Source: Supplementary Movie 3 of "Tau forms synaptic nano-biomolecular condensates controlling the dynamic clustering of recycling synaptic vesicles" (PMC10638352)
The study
The authors use single-molecule super-resolution microscopy in live cultured mouse hippocampal neurons to follow synaptic vesicles and the protein Tau, and test what Tau and neuronal activity do to vesicle organisation.

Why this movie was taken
It shows raw acquisition from dual-colour imaging of one field, at 37 °C with oblique illumination. Left panel (sdTIM): recycling vesicles, labelled by Atto647N anti-GFP nanobodies bound to VAMP2-pHluorin and taken up during an earlier 5 min high-potassium stimulation. Right panel (sptPALM): human Tau tagged with photoconvertible mEos2, with molecules converted by 405 nm light and excited at 561 nm. Contrast appears inverted, so dark means signal. Images were taken every 20 ms (16,000 in the experiment); the printed clock here runs from 0 to 159 s, so the clip may cover only part of it. Scale bar 2 µm. No label says whether the neuron is resting or stimulated during imaging, and the genotype is not stated for this movie. No structure is labelled.

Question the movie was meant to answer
Where are recycling vesicles and Tau molecules detected relative to each other, and how do their signals behave over time?

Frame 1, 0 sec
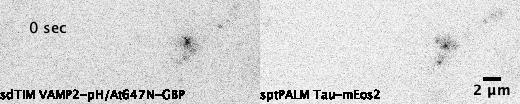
The system is probably a presynaptic swelling on a hippocampal axon, where synaptic vesicles fuse, release transmitter and are rebuilt by endocytosis. VAMP2 is the vesicle SNARE that drives fusion. When vesicles fused during the earlier high-potassium pulse, VAMP2-pHluorin faced the medium, bound the nanobody and carried it back inside, so the Atto647N signal marks vesicles that have recycled at least once. In resting boutons such vesicles are known to be largely confined in clusters, with synapsin as a main organiser. Tau is best known as an axonal microtubule-binding protein, but it also reaches terminals and binds vesicles in other work; the experiment asks whether it alters vesicle organisation.

At the start, recycled vesicles are concentrated in one compact spot with a weaker tail, and a small punctum lies farther along what is probably the same axon. Tau occupies the matching region but spreads more widely, with a dense core, side patches, a second focus at the tail and a faint stretch near the distant punctum. Both therefore share a compartment, though overlap at this resolution does not show binding. The Tau signal reports only mEos2 molecules converted so far, and one frame cannot reveal mobility or whether the neuron is stimulated.

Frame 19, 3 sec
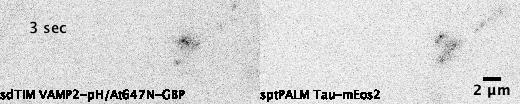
Tau is redistributing, or being resampled, within a compartment whose outline stays nearly fixed, while recycled vesicles keep their main cluster. Tau's dense core thins over these seconds, the side patch becomes distinct, and signal fills in between core and tail, so by 3 s Tau traces a bent band. Tau elsewhere binds microtubules for only tens of milliseconds at a time (PMC9205779), so molecules could spread this far in seconds. However, mEos2 molecules also blink, bleach and are replaced by newly converted ones, which could redraw the pattern without net movement.

The VAMP2-labelled vesicles remain concentrated in the same spot, slightly broader and weaker at its peak, as expected if most are confined. The small vesicle punctum along the probable axon holds its position while it fades, and a spot farther out is clearer at 3 s; faint signal was already there, so this does not show transport. Tau on the same stretch does move: over about three seconds one spot slides roughly 0.5 µm toward the bouton while a nearer one slides roughly 0.7 µm away from it. The axon therefore carries Tau past vesicles that stay put.

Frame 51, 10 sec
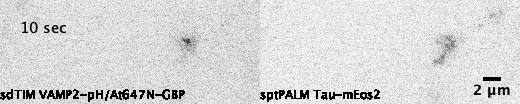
Recycled vesicles stay held in the main cluster, while Tau keeps sampling a broader part of the same compartment. The VAMP2-labelled cluster remains in place and looks more compact by 8 to 10 s, as the small focus at its tail fades. This fits vesicles confined by a local matrix, although loss of Atto647N by bleaching or blinking could also trim the weaker edge.

Along the probable axon, a vesicle punctum sits at one position from about 5 to 7 s, the same place as the punctum at the start, and is gone by 8 s. Return to the identical spot favours one tethered vesicle whose dye switches, though a second vesicle using the same stop would look alike.

Tau's side patch weakens, while its tail focus stays at one point; by 10 s Tau forms a fairly continuous band from core to tail, where vesicle signal is now sparse. Tau is therefore not restricted to the vesicle cluster. On the axon, one Tau spot creeps outward until about 6 s, then runs some 1.7 µm toward the bouton between 7 and 9 s. That is far slower than free diffusion of one Tau molecule, so the spot is probably several Tau molecules moving together, perhaps on a cargo.

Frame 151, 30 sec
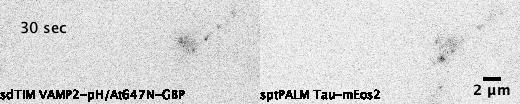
Recycling vesicles now occupy the axon beyond the main cluster as well as the cluster itself, and some stay for a long time. A VAMP2-labelled punctum appears about 3.6 µm out just after 10 s and holds there until 29 s, creeping only about 0.3 µm; others join for 2 to 6 s nearer the bouton, so by 23 s they form a short chain. At 30 s three are spaced along the axon, including one about 6.5 µm out that has held its place since 25 s. Axons elsewhere exchange vesicles between boutons through a shared superpool (PMC2908741), and these could belong to it, but they are mostly parked, and none can be followed out of the cluster. Dye switching probably sets some of the sudden starts and ends.

The cluster stays in place while its internal pattern shifts and its peak weakens. It broadens again, so the compaction at 8 to 10 s was probably fluctuation.

Tau still spans core, side patch and tail. The tail focus keeps one fixed position throughout and is strongest by 30 s as the core becomes sparse, so some Tau is held there rather than resampled at random. Distal axonal Tau drifts a micrometre or more toward the bouton after 22 s. One axonal Tau spot coincides with a vesicle punctum, whereas the nearest punctum lacks a clear Tau partner.

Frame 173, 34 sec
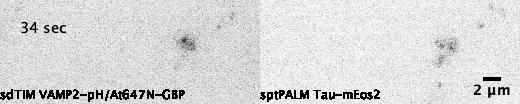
The main bouton keeps its recycled vesicles confined while vesicles outside it come and go at a few sites along the axon. In the VAMP2-labelled cluster, the strongest signal moves between the two ends and peaks again at 34 s, so the weaker peak at 30 s was not steady dye loss. Local vesicle jostling or dye blinking could produce this.

The punctum nearest the cluster shifts about 0.2 µm inward, fades after 31 s, flickers, and is gone by 34 s, with no visible entry into the cluster. The next vesicle site stretches briefly along the axon and dims near 32 s, then recovers in place, while the vesicle about 6.5 µm out stays parked. This fits tethered vesicles with switching dyes more simply than vesicles shuttling in and out.

Tau's tail focus weakens in place while its core regains distinct foci, through newly converted molecules or local movement. On the axon, a Tau spot slides outward by nearly a micrometre from 31 s and lies beside the recurring vesicle site at 34 s. It arrives at a vesicle already there, so their overlap is a meeting, not joint transport. A second mobile Tau spot lies beyond the tail, without vesicle signal, which suggests the process continues there.

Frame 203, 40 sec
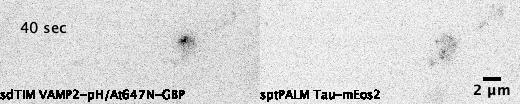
The axon keeps a vesicle, or a small group, parked at its outer stop, as it has since about 30 s. The VAMP2-labelled punctum there brightens and stretches along the axon at 35 s because signal appears about 0.3 µm nearer the bouton, then stays put through 39 s. It dims at 40 s and is undetected only in the last view, too brief to show a vesicle leaving; a dye switching off is the simplest reading. A second vesicle, about 6.5 µm out, is still held at its own site.

In the bouton, the recycled vesicles spread into a weak haze at 36 s, resolve into a row of foci at 37 s, and are concentrated at the end away from this axon stretch by 40 s. The cluster's footprint barely moves, so this is probably local rearrangement or blinking within a confined pool.

Tau traces a curved band with a sparser middle from 36 to 38 s, then fills in as a rounded patch. On the axon, one Tau spot comes in by about 0.6 µm between 36 and 38 s and then lingers roughly half a micrometre beyond the parked vesicle. It does not move the vesicle and is still there when vesicle signal dims, so Tau presence there does not depend on labelled vesicles.

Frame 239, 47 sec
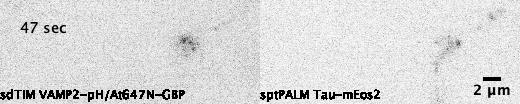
The bouton loses a long-held Tau focus in its tail while its recycled vesicles loosen within the same footprint. Tau's tail focus, fixed in one place since the start, falls to about 60 per cent of its strength within a second at 45 to 46 s, leaving a thin, even line of Tau from core to tail and slightly beyond. Release of bound Tau along a microtubule bundle would look like this, but so would bleaching of several mEos2 molecules.

VAMP2-labelled signal broadens into a rounded mass by 44 s, then separates into several foci. At 45 s a vesicle spot lights up just outside the axon-facing edge, and within a second a focus sits at the pool's lower edge instead. A vesicle joining the pool would fit this order, although two dyes switching in turn would look similar.

At the outer stop the vesicle is back within a second and stays through 47 s, missing only briefly, without travelling. Its return to the same point makes a blinking, tethered vesicle more likely than repeated arrivals.

Tau also gathers into a strong focus at the axon-facing edge. On the axon one Tau spot runs outward by more than a micrometre after 40 s toward the distant Tau focus, which then strengthens, while another stays behind.

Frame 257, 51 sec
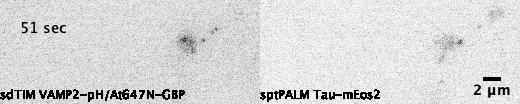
The axon again holds recycled vesicles at several stops outside the bouton, and the outer one has been occupied almost without a break. The VAMP2-labelled punctum there stays at the same point through this interval, sharpening from about 48 s, the behaviour of a tethered vesicle. Near the bouton, a second punctum emerges faintly just after 50 s, about 2 µm from the pool, and is distinct by 51 s, with a short streak between the two. A vesicle leaving the cluster could produce this sequence, but no path from the cluster is caught, and dye recovery remains possible.

The main pool tightens around 48 to 50 s, then regains its extension, without losing its position, so the pool stays confined.

Tau moves out at both sides of the bouton. On the axon side its strong focus breaks up near 48 to 49 s and re-forms nearly a micrometre farther out, at the axon entry, just before the vesicle punctum appears almost beside it. On the other side a Tau spot leaves the end of the tail and travels about 1.5 µm along the continuing process by 51 s. Tau is probably moving on tracks that pass through the bouton, but proximity does not show that it captures vesicles.

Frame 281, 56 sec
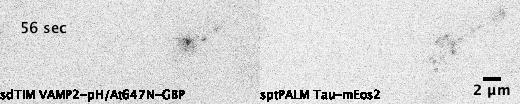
The axon keeps recycled vesicles waiting just outside the bouton, where they shuffle rather than travel. The VAMP2-labelled punctum nearest the cluster shifts toward it by 54 s, then sits farther out at 55 s, a difference of about 0.6 µm. It never visibly merges with the cluster. Short back-and-forth runs or loose tethering would produce this, as would different vesicles lighting up in turn. The spot between the two stops is lost by 54 s without clear travel. The outer stop stays occupied throughout, flickering near 53 s and weakening at 56 s.

The main vesicle pool contracts to a smaller focus as its extension fades, which is within its earlier fluctuations.

Tau loses its focus at the axon entry at 52 s, and over the next two seconds a Tau spot runs outward from there by about 1.7 µm, close to a micrometre per second, ending beside the outer vesicle stop near 54 s. That is motor-like in speed, though confined diffusion along the axon cannot be excluded from one run. It passes the inner vesicle without shifting it outward, so the two are not moving as one cargo. The bouton's remaining Tau thins into separate foci, and axonal Tau forms a beaded line by 56 s.

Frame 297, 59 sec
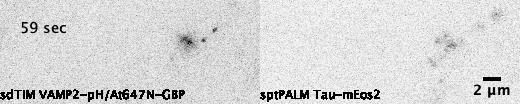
The axon keeps recycled vesicles at both stops outside the bouton, and these sites behave independently. The inner VAMP2-labelled punctum weakens late in second 56, recovers in place and is sharp by 58 s. The outer one fades around 57 to 58 s, then is strong at 59 s, slightly nearer the bouton. A focus shift of the whole axon would not easily dim one and brighten the other, so local tethering, new arrivals or dye blinking fit better. No vesicle is seen travelling between the stops.

The main pool loosens into scattered foci at 58 s, then regains a peak within the same footprint. A faint vesicle streak appears at the Tau-rich tail at 58 s, too brief to show exit.

Tau regroups into a denser core, then separates again. Its axonal focus overlaps the outer stop, but is compact when vesicles there are weak and diffuse when they are strong, so the two signals do not rise together. A weak Tau spot persists beyond the tail, strengthening the case that the process continues there.

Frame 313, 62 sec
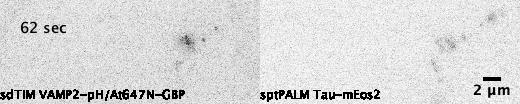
The bouton now has recycled vesicles on both sides: at the axonal stops and in the Tau-rich tail. A faint VAMP2-labelled spot appears in the tail at 60 s, smears into a streak pointing toward the cluster at 61 s and remains a loose patch at 62 s. It lasts longer than the brief streak at 58 s, which supports the tail as part of the same process. The smear suggests mobile vesicles, but does not show whether they left the cluster or approached it. Tau forms a narrow line in nearly the same place, probably along a shared microtubule track.

The inner vesicle stop stays occupied throughout, as for a tethered vesicle, while the outer one weakens by 60 s and partly recovers by 62 s in the same place. The main pool keeps its footprint.

Tau on the axon moves outward during these seconds: the focus near the outer vesicle stop stretches into a streak at 60 s and reaches the distant Tau focus by 62 s, a run of about 1.6 µm at roughly half a micrometre per second. The vesicle at the outer stop is left behind. A Tau spot also settles almost beside the inner stop from 60 s, which earlier lacked a clear partner, so their co-detection is intermittent.

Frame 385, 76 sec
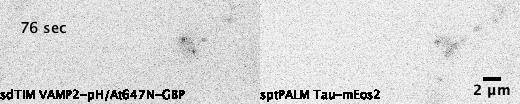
The bouton's recycled vesicles separate into two foci within nearly the same compartment, while axonal vesicles spread over more sites. The VAMP2-labelled pool elongates by 69 s. A small focus then holds its place at its lower edge to 76 s, as the main peak brightens and weakens. This persistence suggests a tethered subgroup rather than momentary flicker.

In the tail, a vesicle punctum moves about 0.9 µm toward the pool between 66 and 67.6 s, then appears to slip back and is lost by 69 s. It is a short two-way excursion, with no entry into the pool seen.

Along the axon, vesicles form a chain reaching past the outer stop at 69 s. The vesicle at that stop, held there for about 36 s, vanishes within a second at 72 s; none is seen leaving, and a single abrupt step suits dye loss. A fainter vesicle is held farther out from about 70 s, and the inner stop stays occupied.

Distal Tau glides inward, from about 6 to 4 µm from the pool between 62 and 75 s, so it marks the empty outer stop at 76 s three seconds after the vesicle signal went. Beyond the tail, one Tau spot moves away while another enters the bouton by 76 s. Tau is mobile where vesicles stay parked.

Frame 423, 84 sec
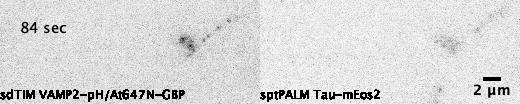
The axon now holds recycled vesicles at more sites at once than at any earlier point described, while the bouton keeps a well-filled, elongated pool. VAMP2-labelled puncta form a chain by 84 s, roughly a micrometre apart, running from the cluster past the outer stop. The inner stop stays occupied throughout, faint only near 81 s, as expected for a tethered vesicle. A blurred vesicle spot appears just beyond the outer stop by 78 s and seems to drift outward by about 0.7 µm before one is again near the stop at 84 s, and a new punctum appears just beyond the inner stop. Several vesicles pausing along one track would explain the chain, but none is seen travelling out from the pool.

The pool's lower focus blurs at 78 s, returns, merges with the main mass near 81 s, then separates again, so this subgroup is only loosely held.

Tau is the clear traveller here. A Tau spot near the inner stop runs about 2 µm outward between 81 and 84 s, at roughly 0.7 µm per second, past vesicles that do not follow it. Beyond the tail, the spot that left earlier has moved on by a further micrometre or more and forms a stronger focus by 84 s, without clear vesicle signal. Bouton Tau meanwhile thins to a haze.

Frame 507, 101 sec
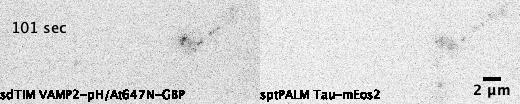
The axon briefly concentrates recycled vesicles outside the bouton, in a stretch between the two stops. VAMP2-labelled signal there is weak at 87 s, but by 90 s two adjoining foci form a streak over a micrometre long, as strong as the main pool. It thins to one small focus at 95 s, doubles at 98 s and is a faint line at 101 s, always on nearly the same stretch. Several vesicles pausing or shuttling together would explain this. The pool's lower focus peaks at 88 s and has dropped by 90 s, so export is tempting, but no transit is seen.

The inner stop is lost at 86 s after about 35 s of occupancy. From 92 to 94 s another vesicle punctum creeps outward by about 0.6 µm from just outside the pool and fades, and from 95 s one is held nearer the cluster than the old inner stop.

Tau keeps two spots on the outer axon when the vesicle streak peaks; one sits close to it without spreading or brightening in step. A strong Tau spot stands nearer the bouton at 92 to 94 s, then Tau there swings in and out by about a micrometre, which helps make the fuller line seen at 101 s. The Tau spot beyond the tail slides back toward the bouton by 97 s, then out again, still without clear vesicle signal.

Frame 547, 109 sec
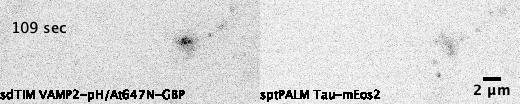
The bouton draws its recycled vesicles into a tighter pool, while the axon beside it briefly empties. VAMP2-labelled signal reaching from the pool toward the axon is a broad haze at 102 s and gone by 105 s. The pool then intensifies in place and by 109 s is the strongest vesicle signal in view. Vesicles rejoining a confining matrix would explain this order, but no return is seen, and dye recovery could also brighten the pool. This late peak again argues against steady dye loss.

Three axonal vesicle puncta, including one held since 95 s next to the pool and one held about 5.6 µm out since 70 s, are lost within about a second at 104 s. Tau spots on the same stretch stay sharp, so a simple loss of focus is unlikely; chance dye loss or a shared release from tethers remain open. One punctum is back between the old stops by 109 s, and farther-out vesicles persist, changing in strength.

Tau on the axon moves smoothly meanwhile: one spot turns at 105 s and glides about 0.8 µm toward the bouton by 109 s. Bouton Tau breaks into sparse foci by 105 s, then refills without matching the vesicle peak. Beyond the tail, Tau forms a compact focus plus a weaker spot nearer the bouton, still without clear vesicle signal.

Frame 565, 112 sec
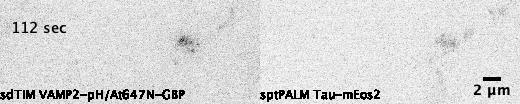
The bouton quickly loosens the tight vesicle pool it held at 109 s, so that compaction was a passing state. VAMP2-labelled signal extends toward the lower edge by 110 s, and a small focus separates there and lasts through 112 s. A second appears at the axon-facing edge in the last second. Vesicles spreading within a confined pool fit this, as do different dyes lighting up; the edge focus is no proof of export, since it is not seen to advance.

The axonal vesicle punctum stays sharp to 110 s, then gives way at 111 s to one about half a micrometre farther out, where signal lasts until the end of this interval. A short hop between two tethering points would fit, as would one dye fading as a neighbour lights up.

The axonal Tau spot that turned back at 105 s keeps gliding toward the bouton, by nearly a further micrometre, and at 112 s lies close to this vesicle site. The vesicle does not travel with it, so the two meet on the axon rather than ride together.

In the tail, a faint vesicle spot appears by 111 s and briefly coincides with a Tau spot. Bouton Tau gathers from a curved band into a flatter patch, while its focus beyond the tail weakens to a faint line.

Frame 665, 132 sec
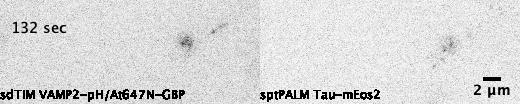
The axon refills its vesicle stop and then holds it, while the bouton keeps its recycled vesicles in the same compartment. VAMP2-labelled puncta come and go between about 3.0 and 3.7 µm from the pool from 118 s, each lasting a second or two, and the stretch is almost empty near 126 s. From about 126.5 s a punctum at 3.5 µm stays to 132 s, with a streak extending farther out to nearly 2 µm, probably vesicles paused along one track. Brief visits followed by stable tethering would fit; exchange of vesicles or dye recovery remains possible, because none is seen arriving from the pool.

The pool broadens by 122 s, its peak shifts toward the axon at 129 s, then it rounds up at 132 s without visible export.

Tau on the axon changes from travelling to waiting. The spot that came in from farther out stops about 2.9 µm from the pool at 115 s and stays there, dim and blurred, to the end of this interval, just inside the vesicle stop. A second spot slides about a micrometre inward from 114 s and merges with the bouton by 122 s, which makes the line seen at 116 to 119 s. One tail spot also moves back toward the bouton after 122 s. Tau can thus enter from both sides, while no vesicle is seen doing so.

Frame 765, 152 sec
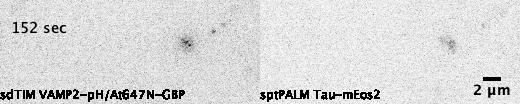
The axon holds recycled vesicles at the same stop for this interval while a Tau spot travels past them. The VAMP2-labelled punctum is stronger than the main pool from 136 to 139 s. It dims to a faint trace just after 140 s, recovers in place at 145 s, stretches along the axon at 149 s and is compact again at 152 s with weaker spots farther out. Its position varies by only about 0.1 µm until it stretches, so tethering with dyes or vesicles switching on and off explains this best; no vesicle is seen travelling.

The Tau spot parked just inside this stop starts outward at about 135 s, overlaps the vesicle near 138 to 139 s, and is more than a micrometre beyond it by 144 s. It then wanders back by 0.7 µm and out again. The vesicle is not carried along and the Tau spot does not stop at it, so the overlap is a crossing. Any binding between the two was too weak or brief to move the vesicle.

A vesicle focus on the axon-facing side of the pool is present at 136 s, indistinct at 139 s, then found at nearly the same position from 140 to 152 s. This favours a local retention site, even if its vesicles exchange.

Tail Tau fades by about 144 s, while bouton Tau persists.

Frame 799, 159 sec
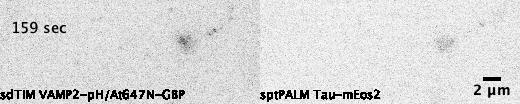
The bouton ends the clip with its recycled vesicles still pooled in one place, though loosely, and Tau briefly arranged around the middle. At about 155 to 156 s four or five Tau foci form a broken ring less than 2 µm across; it is patchy by 156.5 s and filled in by 159 s. Tau on microtubules looping through the bouton could do this, but so could a few foci wandering or sparse sampling. Exclusion by a dense vesicle core is unlikely to be the cause, because the VAMP2-labelled pool is at its weakest and most spread out just then and regains a peak as the ring fills.

The vesicle focus on the pool's axon-facing side is lost at about 154.5 s after some 14 s in place, so retention there is real but temporary.

At the axonal stop, vesicles alternate between single and paired foci about half a micrometre apart, with a short row by 159 s. At 154 s a separate vesicle punctum nearer the bouton steps inward by about half a micrometre in a second and is lost before reaching the pool. It is a candidate for a vesicle returning, but one short step is not proof.

The axonal Tau spot keeps wandering about a micrometre beyond the vesicle stop, within half a micrometre. Outside the bouton, Tau and vesicles share an axon but mostly move on their own.

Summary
A probable presynaptic bouton keeps its recycled vesicles pooled in one place, a few vesicles stay parked on the adjoining axon, and Tau moves through both. Vesicles that took up nanobody during the earlier stimulation form a VAMP2-labelled cluster whose centre shifts by less than 0.3 µm from 0 to 159 s. Inside it, vesicles or blinking dyes rearrange within seconds: the pool is tight at 109 s, looser by 112 s. Known presynaptic matrix proteins such as synapsin could confine it, but none is visible here.

Axonal vesicle puncta hold their position, usually within about 0.1 to 0.2 µm, for up to tens of seconds: an outer one from 36 to 72 s with brief gaps, an inner one from 51 to 86 s, another from 126 s to the end, dimming from 140 to 145 s. They tend to start and end abruptly, as dyes switching on and off would. Only short vesicle steps are seen, of 0.5 to 0.9 µm (67, 93, 154 s), and none is followed between axon and pool. Slow exchange is expected; in other hippocampal boutons about 4% of the pool turns over per minute (PMC2908741).

Tau occupies the same bouton more widely. A tail focus stays in one place until it partly drops at 45 s. On the axon, Tau spots travel 1 to 2 µm at about 0.2 to 1 µm per second in both directions. Converted Tau in the bouton falls to about half by 70 s, probably through bleaching, then changes little until a further decline near the end.

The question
The movie answers this well for one field. Recycled vesicles and Tau are detected in the same bouton and axon, with vesicles usually more compact and Tau broader (0, 40, 59 and 109 s). Their behaviour differs: axonal vesicles are mostly parked, while Tau spots run past them. At 52 to 54 s and 81 to 84 s Tau runs outward beyond the inner vesicle without carrying it, and at 135 to 144 s a Tau spot crosses an occupied vesicle stop and leaves it behind. Along the axon the two signals are only weakly related in time. Inside the crowded bouton single paths cannot be separated, and one field with no comparison cannot show binding or whether Tau or activity changes vesicle organisation.

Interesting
Some axonal Tau spots last tens of seconds; one can be followed from 104 to 159 s, waiting at one place from 115 to 135 s before moving on. Single Tau molecules stay on a microtubule site for only tens of milliseconds in other work (PMC9205779), so this is probably several Tau molecules together, perhaps on an organelle. I am confident that the spots move, less sure what they are. Image Tau with microtubule, lysosome and mitochondrion markers, measure molecules per spot, and block motors.

Vesicles are held at a few axonal sites. These could be tethering sites or small release sites. I am confident they stay put, less sure whether a gap means departure, since a switching dye looks the same. Track vesicles with a photostable label, mark active-zone proteins and disrupt actin, which supports axonal vesicle runs of about 1 µm elsewhere (PMC7578807).

Three axonal vesicle puncta are lost within about a second at 104 s while Tau nearby stays sharp, and the pool then brightens. A coordinated release is possible, but chance dye loss is not excluded, so confidence is low. Record calcium or local activity together with vesicles to see whether such losses follow spikes.

